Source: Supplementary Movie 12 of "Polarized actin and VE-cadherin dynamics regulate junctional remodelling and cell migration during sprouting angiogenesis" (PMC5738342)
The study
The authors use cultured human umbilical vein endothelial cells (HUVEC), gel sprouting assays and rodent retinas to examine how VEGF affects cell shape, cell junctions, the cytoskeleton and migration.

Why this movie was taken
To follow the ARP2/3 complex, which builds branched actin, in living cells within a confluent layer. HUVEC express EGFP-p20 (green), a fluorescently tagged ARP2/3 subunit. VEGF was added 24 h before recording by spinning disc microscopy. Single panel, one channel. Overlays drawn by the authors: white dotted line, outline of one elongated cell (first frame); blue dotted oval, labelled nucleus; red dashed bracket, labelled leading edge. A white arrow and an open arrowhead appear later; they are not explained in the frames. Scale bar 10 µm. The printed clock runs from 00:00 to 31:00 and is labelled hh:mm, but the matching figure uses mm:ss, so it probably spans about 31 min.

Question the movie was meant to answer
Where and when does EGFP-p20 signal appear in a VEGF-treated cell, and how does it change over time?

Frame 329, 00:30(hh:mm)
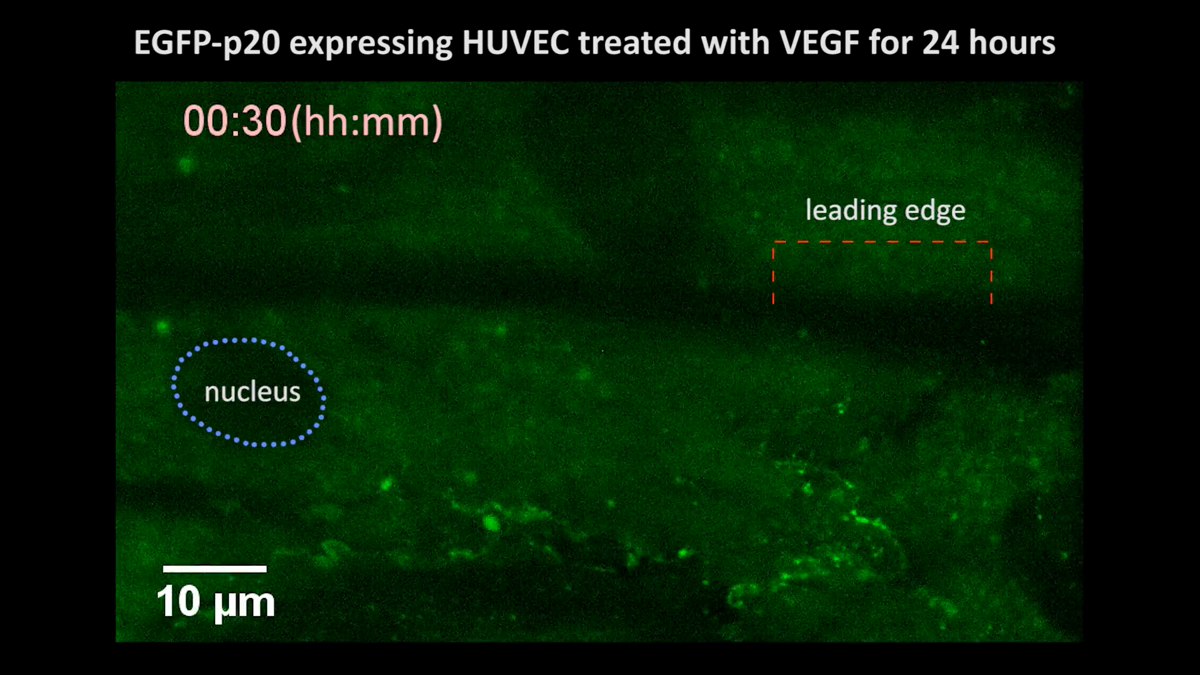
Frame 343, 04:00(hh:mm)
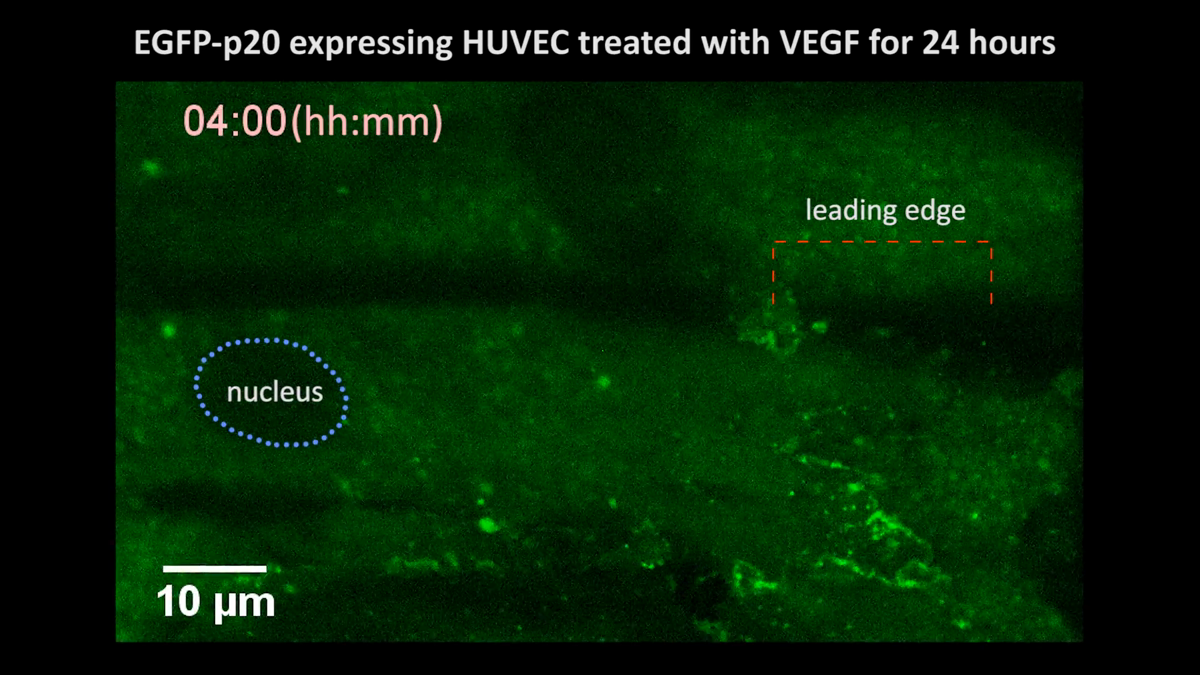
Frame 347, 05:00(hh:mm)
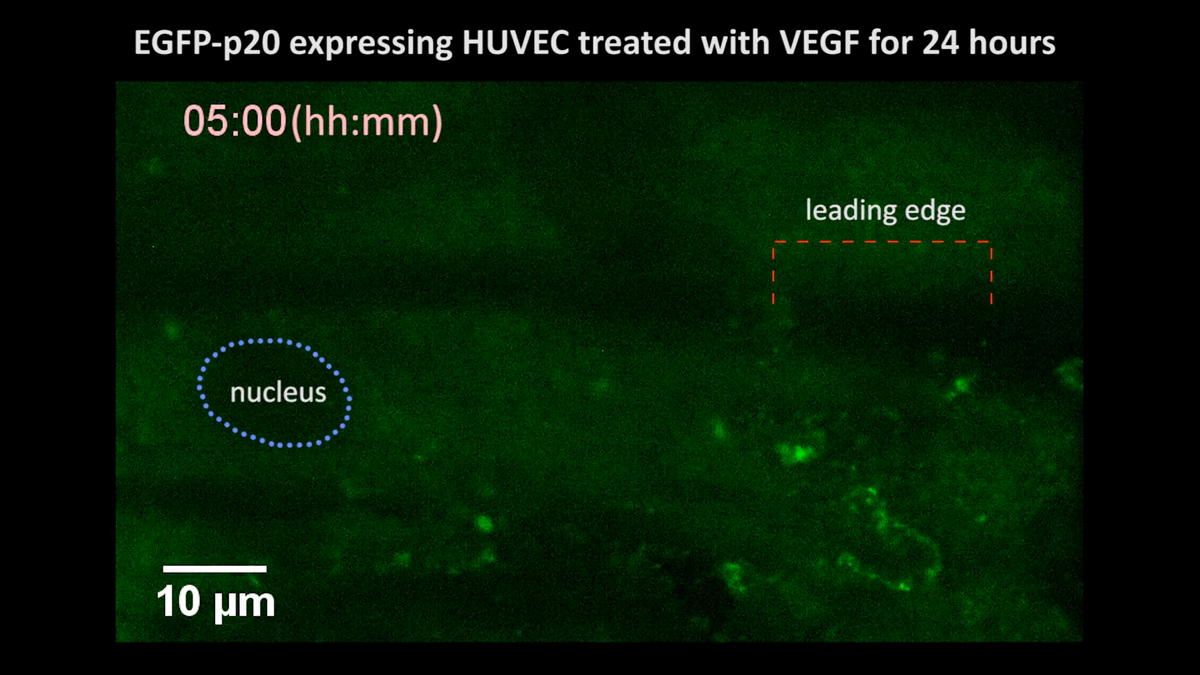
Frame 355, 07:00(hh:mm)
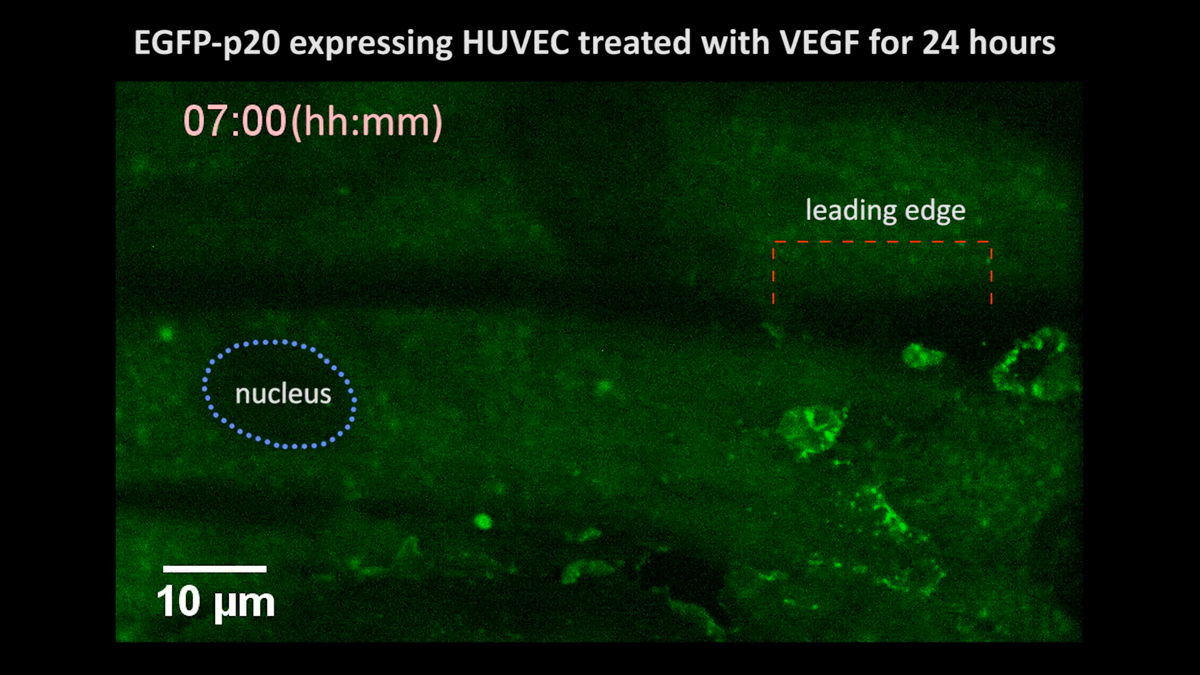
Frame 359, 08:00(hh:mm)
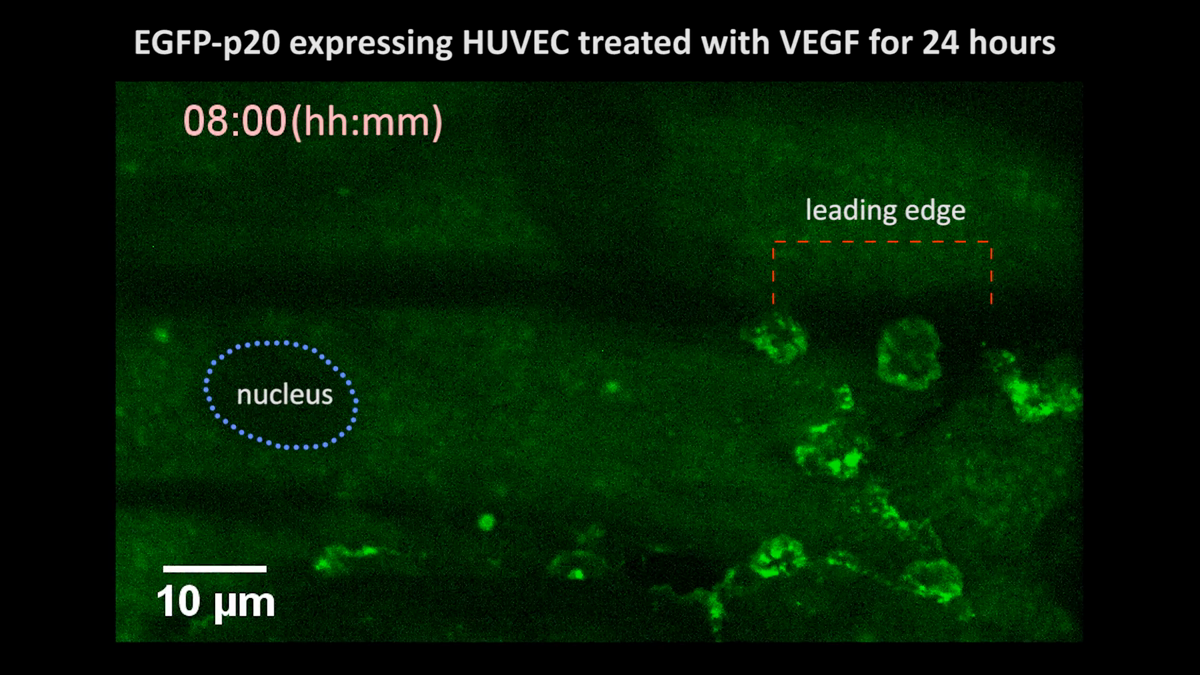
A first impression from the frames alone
The part of the front that advances carries thin, weak ARP2/3, while the brightest bursts occur on a stretch that hardly advances. Seen: the active corner moves about 12 µm forward, mostly with a thin beaded p20 arc, and the drawn forward lobe at 19:00 holds only diffuse traces. The bright clusters from 14:00 to 29:00 stay within a zone of about 6-7 µm near the fixed arrow and often rearrange rearward. Inference: p20 brightness may report overlap and junction remodelling more than net protrusion, giving two modes at one front: a thin advancing lamellipodial rim and a stationary site that fires repeatedly. This cautions against reading strong p20 as the motor of migration.

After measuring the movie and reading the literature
Brightest ARP2/3 bursts sit in a stationary notch
In the one VEGF-treated endothelial cell filmed, a lobe of the front moved about 10 µm with a mostly thin, dim ARP2/3 label, while four larger bursts recurred at a neighbouring notch that showed no net advance; the lobe also burst brightly several times, so the split is one of degree.

A migrating endothelial cell in a confluent layer must push into, and slide over, its neighbours. ARP2/3 builds the branched actin for such protrusions. The first reader noticed that the part of this front that moves carries little ARP2/3, and that the strongest label sits where little moves.

What cannot be tested comes first. There is one cell, one lobe and one notch, no membrane or junction label, and none of four other movies opened offers a matched front. The correlation that could be run, corner speed against lobe or arc p20, found nothing.

What is seen: the lower lobe's thin, in-focus arc advances about 9.8 µm in 22 min and then stalls. The notch clusters stay within an x-range of about 6 µm with no net trend, although the lower notch creeps forward in the first 10 min. Median excess p20 in the notch is about four times that in the lobe, with four main peaks. Cells moving in opposite directions argue against drift, and no clipping was found.

What counts against a sharp split: the lobe also fires compact bursts, nearly as intense at their peak, and exceeds the notch at 3 of 31 listed time points. Three of its bursts coincide with notch bursts. Two of four notch peaks occur while the corner is advancing. The texture ahead drifts forward at a speed similar to the arc, so the corner and its neighbour may move together.

I think the notch bursts are JAIL, transient lamellipodia that overlap a neighbour, retract and leave new adhesion (about 60%; inferred). Stacked membranes, load on a blocked edge or passive carriage remain possible. Fig. 7f shows this same cell, with the advancing lobe outlined and the notch clusters marked as JAIL. The text says large JAIL drive migration and suggests that new adhesions anchor the cell for pulling. A stationary bright site fits that anchor idea and does not refute the authors' model.

Lamellipodia without net advance are known in confluent HUVEC, and Arp3 tracks edge speed less closely than VASP elsewhere; zebrafish junctions show the opposite, more F-actin with forward movement. What is left as new is a measured mismatch within one front of one cell. A membrane label in one cell only, with p20 and edge velocity mapped along its front, would decide it.

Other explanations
1. Stacked membranes: in the notch this cell, the cell ahead and the cell above overlap, each labelled, so projected brightness rises. For: multi-cell corner with ring-shaped JAIL of neighbours close by. Against: bursts come and go within minutes. About 15%.
2. Load feedback: a blocked edge builds denser branched actin. For: known for single cells (PMC13015326); two of four notch peaks, including the largest, follow the corner's stall. Against: the other two do not; no force data. About 10%.
3. Passive arc: the corner is carried with, or is the rear of, the cell ahead. For: texture ahead moves the same way at 2-6 px/min, against about 4.5 px/min for the arc. Against: the authors draw the arc as this cell's border; the texture ahead keeps moving at 3-5 px/min after the arc stalls. About 10%.
4. Artefact (focus, drift, clipping, flicker): opposed by arc width, opposite cell motions, unsaturated pixels and normalisation. Unequal height of lobe and notch in one plane is not excluded. About 5%.

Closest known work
Nearest: PMC5738342 (source, opened). Same cell, geometry displayed in Fig. 7f, anchor idea stated; what is left as new is the measured mismatch of p20 brightness and net advance between two stretches of one front, n = 1.
PMC7815704 (opened at passages): JAIL are local, overlap neighbours and retract; also says polar JAIL drive migration.
PMC4320108 (opened at passages): confluent HUVEC form and withdraw lamellipodia without cell motion; GFP-actin, not ARP2/3.
PMC6119192 (opened at passages): higher F-actin with forward than with reverse junction movement in zebrafish, which runs against the finding.
PMC5923236 (opened at passages): Arp3 correlates less with edge velocity than VASP, distinct protrusion types; free epithelial edge.
PMC13015326 (preprint, opened at passages): higher membrane stress raises ARP2/3 density; fibroblasts without junctions.

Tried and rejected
Unconstrained arc tracking lost the arc between about 8 and 22 min. Phase-correlation drift was unreliable (static bracket in one patch, implausible shifts in the other); replaced by block texture motion. The first drift script stopped on a library error. Block ranking of p20 in Movie 3 shows only where p20 is brightest and is not used. Lagged correlation of bursts with corner speed found nothing at ±3 min. A claim in my first version that the largest bursts in both places follow the corner's stall was too strong (2 of 4 notch peaks precede it) and was removed, as was the 19:00-19:30 arc brightness. Rearward rearrangement of clusters was not quantified.

